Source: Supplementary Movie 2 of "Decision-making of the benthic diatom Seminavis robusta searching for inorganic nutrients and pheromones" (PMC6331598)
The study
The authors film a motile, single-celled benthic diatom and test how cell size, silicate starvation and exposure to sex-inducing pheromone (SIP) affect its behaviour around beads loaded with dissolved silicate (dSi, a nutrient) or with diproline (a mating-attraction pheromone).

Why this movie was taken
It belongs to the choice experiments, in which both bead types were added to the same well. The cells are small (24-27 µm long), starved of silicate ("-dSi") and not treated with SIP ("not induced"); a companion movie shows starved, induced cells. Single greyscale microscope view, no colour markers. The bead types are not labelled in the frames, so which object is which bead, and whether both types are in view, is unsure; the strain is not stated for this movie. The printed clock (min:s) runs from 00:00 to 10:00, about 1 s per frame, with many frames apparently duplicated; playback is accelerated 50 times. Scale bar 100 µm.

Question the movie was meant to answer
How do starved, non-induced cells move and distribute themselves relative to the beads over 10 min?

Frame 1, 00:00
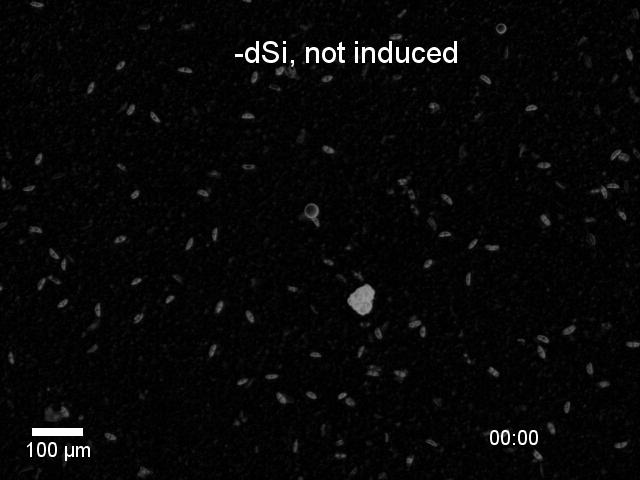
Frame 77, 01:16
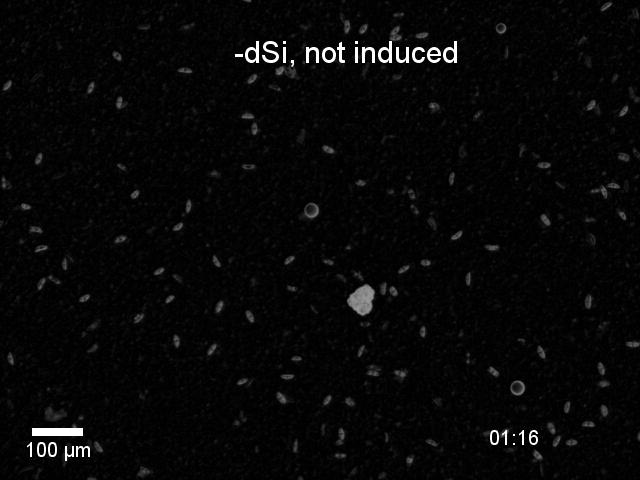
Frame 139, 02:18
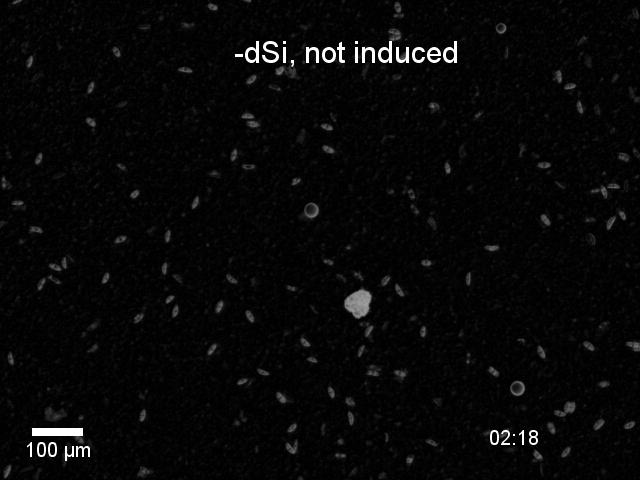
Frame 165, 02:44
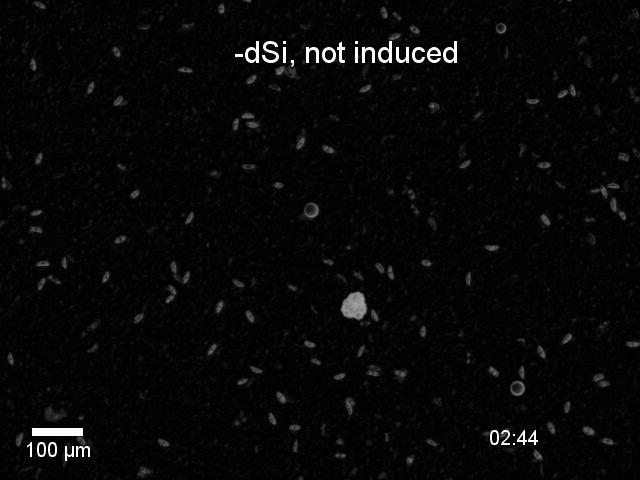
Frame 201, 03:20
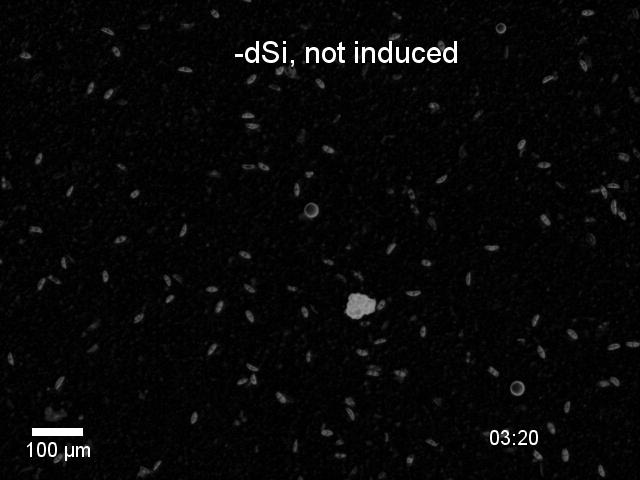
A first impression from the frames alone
Gliders reverse mainly on outward runs, minutes before any gathering shows. Earlier tracking gave 63 reversals on outward runs against 12 on inward runs (about 1.9 against 0.3 per minute of gliding). The bias was already present in the first four minutes, while neighbour counts were still low. Random points in the field and the mass in the companion movie lacked it. Some cells turn with nothing visible to hit, so collision is not required. Inference: the raphe motor's reversal probability depends on the change in silicate along the path, a run-and-reverse form of chemotaxis. This adds a possible mechanism to the longer directional persistence reported up silicate gradients (PMC4742965). The trigger is unmeasured, and crowding contributes later.

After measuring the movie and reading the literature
Diatoms back up when gliding away from food
In one movie, silicate-starved diatoms near a bead read as silicate-loaded went into reverse 64 times in 27 minutes of gliding away from it but only 14 times in 43 minutes of gliding towards it, and one movie of pheromone-primed cells shows a weaker bias of the same kind around a bead read as pheromone-loaded.

Not testable here: there is no blank-bead movie, no replete control and no measured gradient, and there is one movie per treatment. The behaviour is seen; its chemical cause is inferred.

Starved Seminavis glide in runs and back up along nearly the same line. The first reader said they back up mainly when leaving the bright mass, read as the silicate bead. Independent tracking confirms it. At 60-350 µm, 64 reversals fell in 27.4 min of outward gliding and 14 in 43.0 min inward, a ratio of 7.0 (4.1-13.4). By track the rate was higher outward in 30 of 51, inward in 6, tied in 15, and a track's first reversal was outward in 31 of 37. The first four minutes show 14 against 1. 'Before any gathering' is half right: gliders near the mass rise slowly, then jump in minute 5.

The companion movie is the nearest thing to a control. Induced cells, reported to prefer diproline (Fig. 2), show 40 in 24.1 min against 12 in 30.1 around the ring bead (ratio 4.0), outward in 21 of 47 tracks, inward in 8. Around the bright mass they show no outward excess, 10 against 22. This case is weaker: contact filtering cuts the ratio to 1.3-1.4 in two of five settings, and a second, unexplained peak lies elsewhere in the field.

Runs do not curve towards the bead and reversals are near 180 degrees, so steering explains little. Tracks never within 100 µm show the bias. Run-and-reverse chemotaxis is the best account (about 0.75).

Are departures punished or approaches spared? In the main movie inward reversals fall to 0.38x far field and outward ones rise 2.7x. But without contacts the rise is 1.8x (0.88-3.26), and the far field itself is biased (45/35.9 against 35/56.9 min). At the diproline bead the rise holds without contacts (3.5x, 1.7-6.4) and the inward drop is absent. So the outward rise is probable for diproline and unsettled for silicate. Nothing bears on the raphe motor.

The source paper gives counts and speeds (Figs 1, 2, S1, S2, Tables S1-S8), with no reversal rates by heading. PMC4742965 already describes run-reverse movement, longer persistence up silicate gradients and a biased random walk. What is left as new is the split rates and the pheromone match. The 2016 Microbial Ecology paper was not read.

Next: blank alumina and HLB beads, more movies, and a silicate step-down without a bead.

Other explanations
1) Collisions and crowding. Ratio falls from 7.0 to 3.9 without neighbours within 40 µm and the outward excess over far field loses significance, so crowding probably adds; but the bias persists and contact is not significant in the regression (0.21, CI -0.13 to 0.49). Sole cause about 5%. 2) Tracker identity swaps: should add false reversals in both directions; eight crops look real. About 2%. 3) Post-visit mode: tracks never within 100 µm show the bias, and within 40 s of an outward reversal inward rate is 0.36/min against 2.2 outward. Visits before tracking began cannot be excluded. About 5%. 4) Field geometry or local habit: far grid points in the main movie lack it (max log ratio 0.67 against 1.94), but the companion has one unexplained peak, so the diproline case is less secure. About 3% main. 5) A bead cue other than silicate (alumina, surface, light scatter): the same kind of mass has no such effect on induced cells, but they differ in state and carry residual dSi. About 10%. 6) Run age: reversal rises with age, bias holds in every age band; not sufficient.

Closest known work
Nearest: PMC4742965 (opened): same species, dSi versus blank alumina beads; back-and-forth movement likened to bacterial run-reverse, longer directional persistence up the gradient, 'biased random walk', angle analysis excluding directed orientation during reversing events. Same: mechanism class for silicate, and the absence of steering. Left as new: separate outward and inward reversal rates per minute of gliding, their size, and a weaker match at a pheromone bead. Others opened in passages: PMC6460271 (phosphate, taxis plus kinesis, calls dSi, dP and pheromone principles similar), PMC8217010 (25; Cylindrotheca pheromone, speed and net distance), PMC11962607 (26; Seminavis glide/reverse/pivot/stop), PMC10864569 (33; diatoms in a light gradient). None showed reversal rates by heading in the passages read. The Microbial Ecology 2016 diproline-movement paper (10.1007/s00248-016-0796-7) did not come up in the searches and was NOT read; it may contain part of this.

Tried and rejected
Steering towards the bead. Contact, bead-visit memory and run age as sole causes. Drift. Not rejected: crowding as contributor to the outward rise. Kept out: timing after turning outward, because the 4-frame minimum run depresses the first bin; mild avoidance of the mass by induced cells (inward 1.8x far field, CI 1.1-3.0; coefficient -0.46, CI -0.84 to -0.11; but by track 17 against 7, p = 0.06), confounded with the nearby diproline bead. One main-movie ring bead (518,388) also had more inward reversals (17/9.8 v 9/10.8 min, CI 0.21-0.9), likely confounded with the mass.

